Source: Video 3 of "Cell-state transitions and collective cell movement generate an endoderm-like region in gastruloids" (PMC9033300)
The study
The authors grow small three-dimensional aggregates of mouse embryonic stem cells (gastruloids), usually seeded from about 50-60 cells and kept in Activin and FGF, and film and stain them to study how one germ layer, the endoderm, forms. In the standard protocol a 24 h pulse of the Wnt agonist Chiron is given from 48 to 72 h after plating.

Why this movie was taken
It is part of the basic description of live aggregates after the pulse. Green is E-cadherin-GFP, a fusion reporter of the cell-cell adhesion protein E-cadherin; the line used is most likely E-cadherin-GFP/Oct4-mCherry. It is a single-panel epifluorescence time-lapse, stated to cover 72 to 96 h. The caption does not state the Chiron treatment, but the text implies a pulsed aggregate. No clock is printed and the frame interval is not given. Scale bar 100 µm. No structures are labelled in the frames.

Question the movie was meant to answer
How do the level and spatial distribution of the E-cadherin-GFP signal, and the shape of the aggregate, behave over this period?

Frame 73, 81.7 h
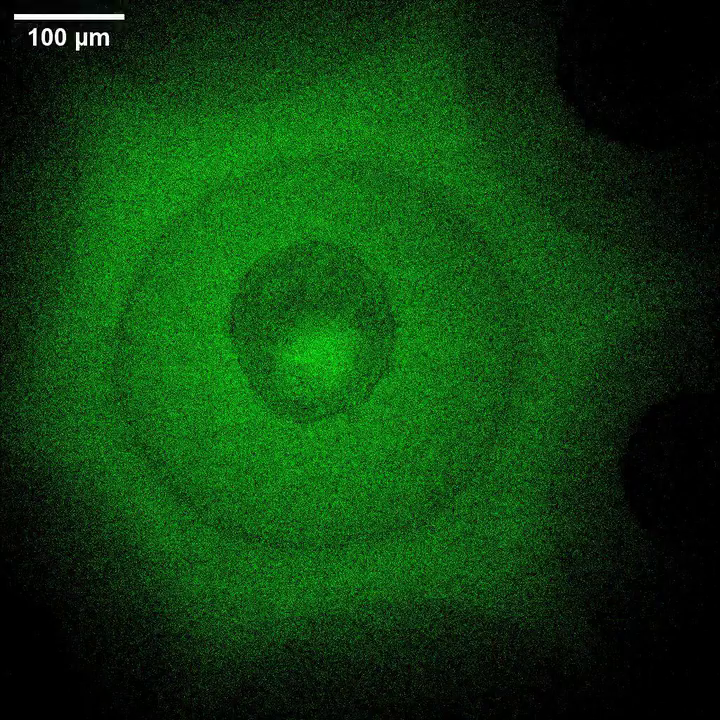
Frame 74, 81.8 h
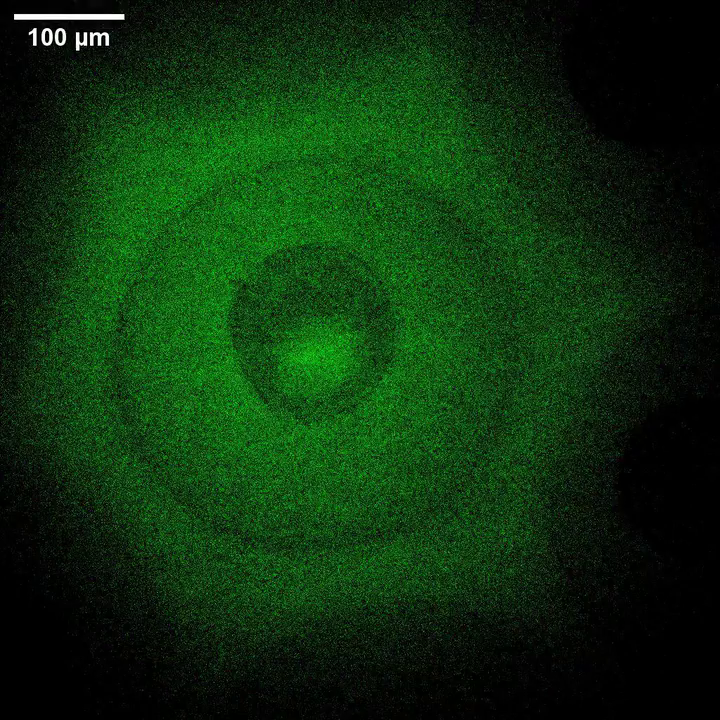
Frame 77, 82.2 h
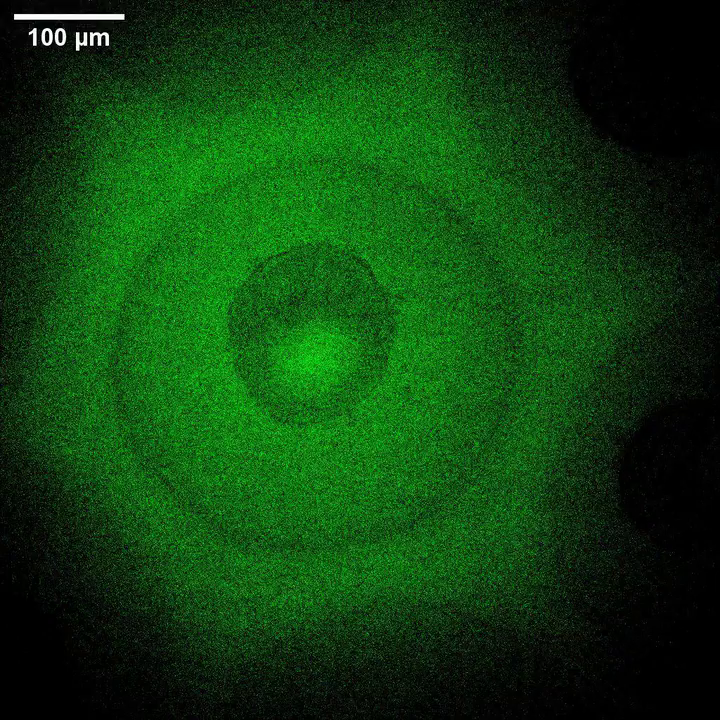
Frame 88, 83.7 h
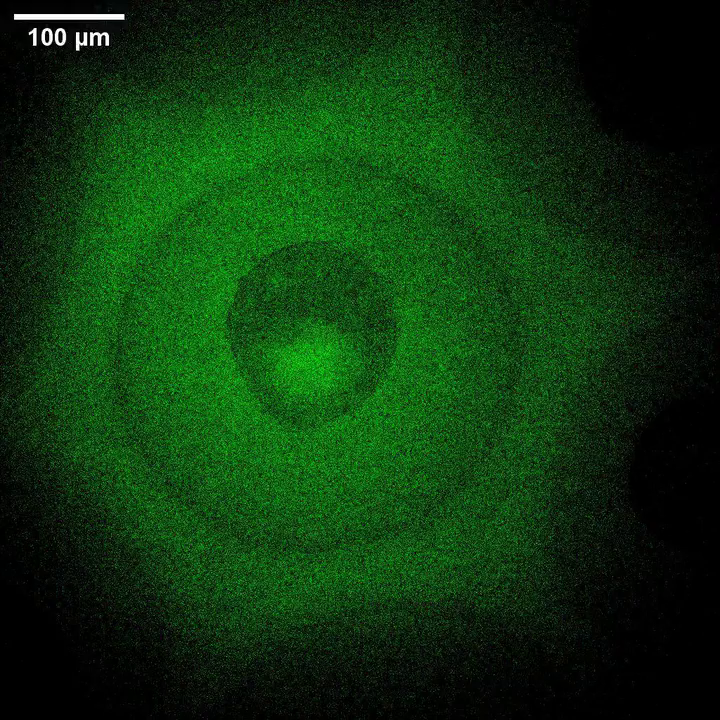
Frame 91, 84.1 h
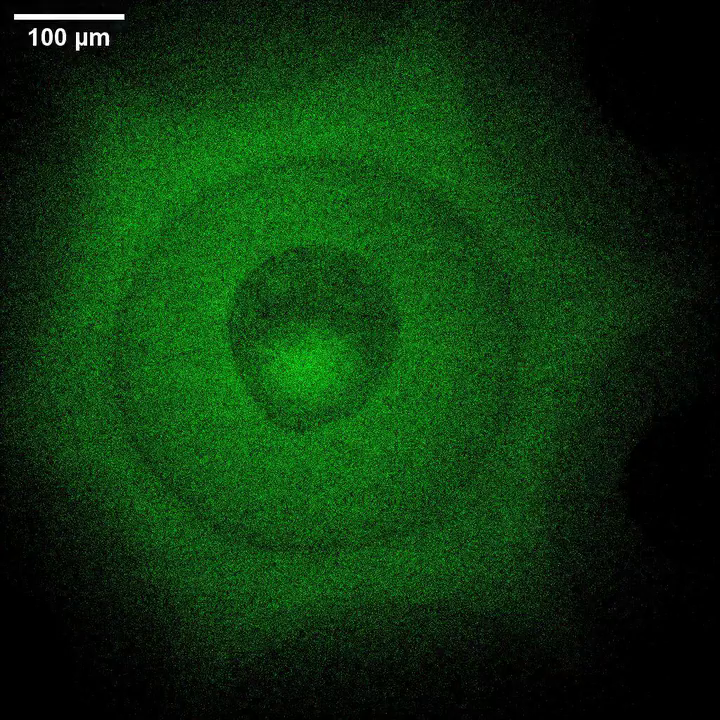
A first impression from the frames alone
The E-cadherin-rich cells end up outside the E-cadherin-low cells, opposite to the simplest adhesion-sorting prediction. Frames: a dim rim surrounds the domain on all sides in projection until about 88.7 h. By 96 h the domain projects from the pole, its centre (about 87 µm out by the earlier measurement) lying beyond the body's radius of about 82-85 µm. Established: when two cohesive populations differ only in adhesion strength, the more cohesive one is expected to be enveloped by the less cohesive one. Inference: a simple E-cadherin difference, which my notes leaned on, would keep this group inside. The body must resist mixing in another way, such as another cadherin, high interfacial tension, or active migration or axial extension that pushes the group out. Alternative: a bud already facing toward or away from the camera rolled into profile, so the domain was never enclosed.

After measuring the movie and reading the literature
Sticky cells reach the tip, not provably outside
In this one mouse stem-cell aggregate the cells rich in the adhesion protein E-cadherin shift from near the middle of the image to a bulging pole, but a single blurred view cannot show whether they lose their covering of other cells, and the source paper already reports the shift and says simple adhesion sorting does not explain it.

What cannot be said comes first. This movie is one aggregate in one blurred view, so it cannot show whether the E-cadherin-rich cells lose their covering of other cells. 'Reaches the tip' is seen; 'ends outside' and any cause are untested.

After a Wnt pulse most cells of a mouse gastruloid lose E-cadherin, while one group keeps it and becomes endoderm. Here that group's centre stays 0.29-0.40 body radii out until about 83 h, then moves to the body's edge: 0.99 at frame 153 and 1.00-1.02 at frames 165-177. It ends on the fitted circle, not clearly beyond it. The gap between the group and the outline goes from 36-40 µm to about 7-10 µm at frames 144-156. Against a clean loss, frame 138 and frames 162-174 give larger values, and the edge detector is close to its null by then. A fine outline still runs round the group in averages at frames 131-152.

Rolling of a bud into view is not excluded. After frame 114 a rigid roll fits the outline within about 12 µm. Earlier it fails: a dim tip stood 7-17 µm beyond the prediction at frames 42-102, before the bright group arrived, and a bright body spot kept nearly the same direction while the pole swung about 60 degrees. Optical sections show the E-cadherin network withdrawing to one pole in 2 of 3 live movies; the third is uninformative. None clearly shows escape to the outside.

The mechanical inference fails as stated. The simple rule concerns populations that differ only in adhesion; these also carry N-cadherin, have raised tension at island boundaries, and are moved by tissue flow. A partly covered polar domain is not an inverted shell.

The source paper has most of this: the same retraction (Fig 3A), a pole that 'protrudes outwards to form the tip', and a statement that simple differential adhesion is not enough. It calls the 96 h core surrounded, but its own sections and maps show partial cover, at 92 h the domain seems to touch the outline, and at 120 h such cells reach the surface. One 96 h aggregate is unpolarized. Elsewhere, E-cadherin-positive ES cells ending as an outer shell and endoderm sorting to the surface whatever its adhesion are known. What is left is narrow: whether and when the cover is lost.

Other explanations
(1) Bud rolled into profile: sole cause 0.1, contributor 0.4. FOR: one view; 61 degree azimuth change; from f114 the silhouette is within about 12 µm of the rigid-roll prediction, so the late half does NOT exclude rolling; the body spot itself moved about 20 µm (f42-168). AGAINST: at f42-102 the silhouette exceeds the prediction by 7-17 µm, so a dim tip preceded the domain (assumes fixed final shape, no growth); the spot's azimuth changed only about 4 degrees from f42 to f168 while the pole azimuth swung about 60; 2 movies in section show retraction. (2) E-cadherin loss elsewhere, not movement: contributor 0.5, sole 0.1; body intensity 105 to 50 (partly background decline), network fragmentation in Fig 3A. (3) Surface sorting by apical polarity: contributor 0.25, untested. (4) Out-of-focus glow makes a covered domain look exposed in the last frames: 0.5.

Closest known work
Nearest: PMC9033300 (source, opened): same movement, tip, tension and rejection of simple differential adhesion; differs in calling the core surrounded. What is left as new: only whether and when the cover is lost, untested. PMC7788919 (opened): wild-type ES cells start inside E-cadherin-null cells, and by 48 h most form the outer shell; same reversal of the Steinberg prediction, linked to surface polarity; a shell of undifferentiated cells, not a pole. PMC3925315 (opened): differentiated primitive endoderm sorts to the surface whatever its adhesion; N-cad-null/E-cad-null mixes border (82%) more than envelop (17%); no axis. PMC13160121 (opened, human preprint): N-cadherin knockdown turns hemispheres into core-shell, E-cadherin knockdown does not. PMC12621816 (opened, preprint): in a model adhesion alone does not robustly give an axis. PMC9481465 (search abstract only): cadherin code and cortical tension.

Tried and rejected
Gaussian width fit diverged. On-axis rim minimum failed late, replaced by an outline detector with a null in the medium, still noisy after f158 and with outliers at f6 and f138. Rigid-roll test: informative only before about f108. Automatic domain-to-outline distance in sections: segmentation failed in video 8 (5 of 5 frames) and in the first video 10 frame, and picks up debris in the rest, so only the overlay of 4 video 10 frames is used, by eye. Searches on flows/wetting and cadherin mutants found nothing closer.

